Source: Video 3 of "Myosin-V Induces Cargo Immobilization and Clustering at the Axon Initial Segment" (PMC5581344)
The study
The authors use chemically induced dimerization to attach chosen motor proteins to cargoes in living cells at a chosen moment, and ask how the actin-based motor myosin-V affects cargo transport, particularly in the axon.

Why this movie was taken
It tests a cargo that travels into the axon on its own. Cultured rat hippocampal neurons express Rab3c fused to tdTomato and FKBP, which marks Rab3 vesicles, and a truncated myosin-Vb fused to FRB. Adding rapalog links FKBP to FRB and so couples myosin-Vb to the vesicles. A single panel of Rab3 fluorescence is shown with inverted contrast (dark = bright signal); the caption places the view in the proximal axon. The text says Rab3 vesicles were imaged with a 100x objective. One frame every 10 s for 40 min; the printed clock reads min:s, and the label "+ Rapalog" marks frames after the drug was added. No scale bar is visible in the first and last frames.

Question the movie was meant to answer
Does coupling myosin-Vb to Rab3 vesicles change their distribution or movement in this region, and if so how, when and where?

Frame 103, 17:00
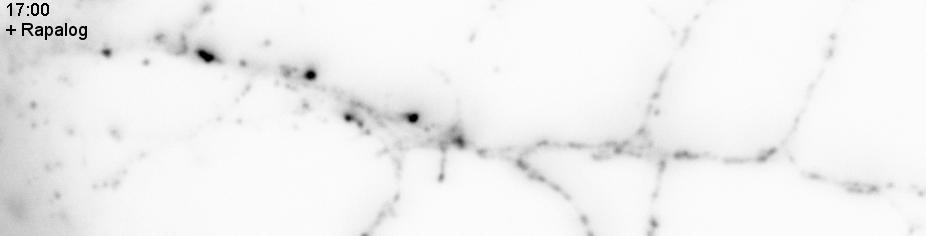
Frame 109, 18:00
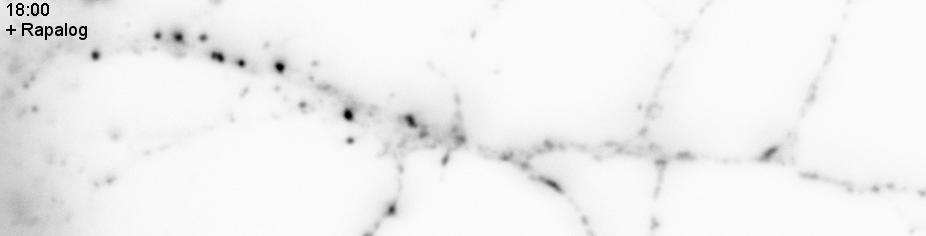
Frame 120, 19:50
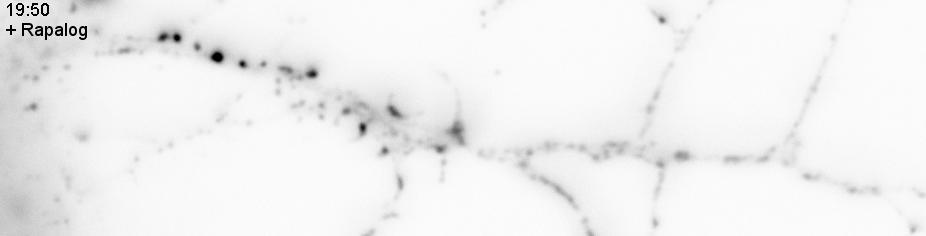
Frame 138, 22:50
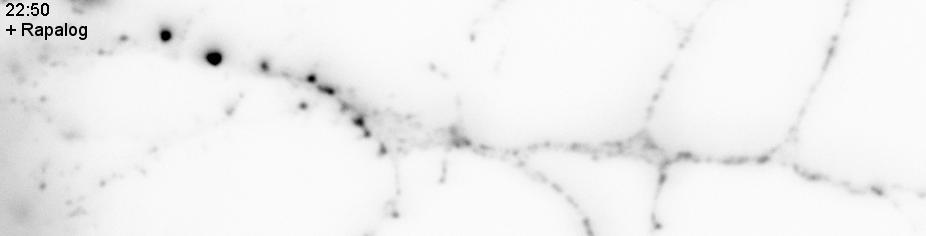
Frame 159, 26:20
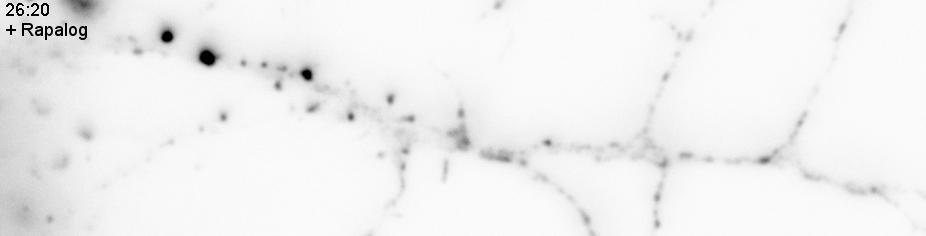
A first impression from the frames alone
Rab3 clusters coarsen, fuse and round up like cohesive bodies. Frames: a row of compact spots (18:00-18:10) gives way to two large, smooth, round clusters by about 21:40, which last to 40:00. When the satellite joins the smaller cluster, the pair is two-lobed at 35:00, oblong at 35:20 and round by 36:30. Earlier pairs could merge and separate again (15:20-16:20), so cohesion seems to rise with time. Established: FKBP-tagged vesicles carry many tags, and a dimeric myosin-FRB could bind tags on two vesicles. Inference: rapalog may cross-link vesicles through the motor, or the vesicles may share one dense actin patch. The first would be clumping and not actin-based anchoring, and would change the reading of the experiment.

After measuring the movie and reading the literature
Motor-coupled vesicle clumps join, sometimes scatter
In one neuron, after a myosin motor is attached to Rab3 vesicles, two large clumps grow and each absorbs small neighbours, but equal-sized clumps that join come apart again and one late round clump scatters, so the clumps do not simply become stickier with time.

What cannot be said comes first. The movie does not show that clumps truly fuse, or that they grow stickier with time. Sliding the recorded satellite onto the recorded body in a simple overlap model, with the display's clipping, gives the same fall in elongation as the movie. A shared location and real mixing therefore look the same. Tests that would decide the cause (a motor-dead dimer, a monomeric motor, actin loss, bleaching half a clump) are not in the files or the paper. All counts come from one cell.

What is seen: after rapalog couples myosin-Vb to Rab3 vesicles, two bodies in the soma-side axon become large and persist from about frame 127 to the end. The larger grows from about 60 to 280 px, and light around its clipped core rises too. Six joins involving these bodies or their precursors were counted. The three before frame 125 came apart and the three after it lasted. But the early ones joined near-equal partners and the late ones were small onto large, so time and size cannot be separated. At a lower threshold the last satellite also detached repeatedly before staying. Two of the three lasting joins rounded within about 10 to 40 s, with small rebounds in one; the third wavered for about 100 s. The smaller body later shrank.

A third late body, just as round, dwindled, re-formed at the same place and then scattered while its neighbours stayed steady. That counts against an irreversible glue as the whole story.

The first reader's cross-linking idea remains open as a contributor. The motor carries a coiled coil, and the paper's no-motor and no-rapalog controls remove the bridge as well. Against it as sole cause: off-patch Rab3 structures in rapalog-treated cells keep control size, while those on actin patches are larger, and COS7 peroxisome clumps with the same motor break up. The second is weak evidence, from one cell with another cargo. Holding on local, perhaps mobile, actin-rich sites fits best, but this movie has no actin channel.

The paper already names the clustering, shows this cell in Fig. 3B and says vesicles coalesce on actin patches. Re-separation and scattering are not described. Round, joining vesicle clusters are known from synapsin-synaptophysin condensates. Video 2 shows one growing cluster, without joining and becoming less round; Video 1 does not repeat it. What remains new is small: in one cell, joins can reverse and a late round clump can scatter.

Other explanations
(a) Cross-linking by the dimeric motor bridging FKBP tags on two vesicles: sole cause about 10%; contributor about 40% (overlaps the main reading). FOR: construct has a coiled coil and is drawn two-headed; dimerizer called essentially irreversible; the no-motor and no-rapalog controls also remove the bridge, so do not exclude it. AGAINST: off-patch structures not enlarged; 1 of 3 late round bodies scatters; clumps break up in COS7, area-weighted size 3833 to 314 px between frames 51 and 121, though that is one cell, another cargo, with kinesin also attached. Tests needed: motor-dead and monomeric motor; not run.
(b) Overlap on a shared site without fusion: part of the main reading; the simulation fits it.
(c) Liquid-like vesicle phase, about 10%. FOR: round, joining bodies. AGAINST: overlap plus clipping gives the same shapes; no mixing test; near-equal pairs split 3 of 3.
(d) Membrane fusion into larger organelles, about 5%: not excluded optically; splitting and scattering disfavour it.
(e) Display or focus artefact as the whole cause, about 5%: growth also shows in the halo, joining at several thresholds. As cause of the smooth round look: likely a real contributor.
(f) Vesicles filling a varicosity, about 10%: no membrane or volume marker, untested.

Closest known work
Nearest: PMC5581344 (source, opened in full): same cell, clustering and coalescence on actin patches. Left as new: near-equal pairs re-separate, a late round body scatters and re-forms, small-onto-large joins last.
PMC7801664 (opened, passages): synaptophysin-synapsin vesicle clusters are round, fuse and coalesce; same look, different glue, no motor coupling.
PMC9763335 (opened, passages): light-induced CRY2 cross-linking clusters synaptic vesicles; shows cross-linking can gather vesicles; no myosin.
PMC2533098 (opened, passages): myosin-Vb as dynamic tether, overexpression gives large peripheral endosomes; fits anchoring, non-neuronal.
PMC9671092 (opened, passages): myosin-V vesicle focus in fission yeast condensed by a formin; different organism, no chemical coupling.
PMC5021521 (abstract only): Spir, myosin V and Rab11 vesicles; a lead for mobile actin-vesicle bodies.

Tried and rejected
Rounding as proof of fusion: rejected, overlap simulation gives the same. Cohesion rising with time: not separable from size ratio, and one late body scatters. Falling spot number as proof of coarsening: not clean. Saturation as sole cause of growth: halo rises. Drift: spacing changes. Focus loss for the scattering: neighbours steady. Repeated frames: none. Summed intensity as mass: unusable, cores clipped. Roundness as a sign of myosin: a round blob is present in Video 1 before rapalog. Searches for dimeric-motor cross-linking of vesicles found no match.

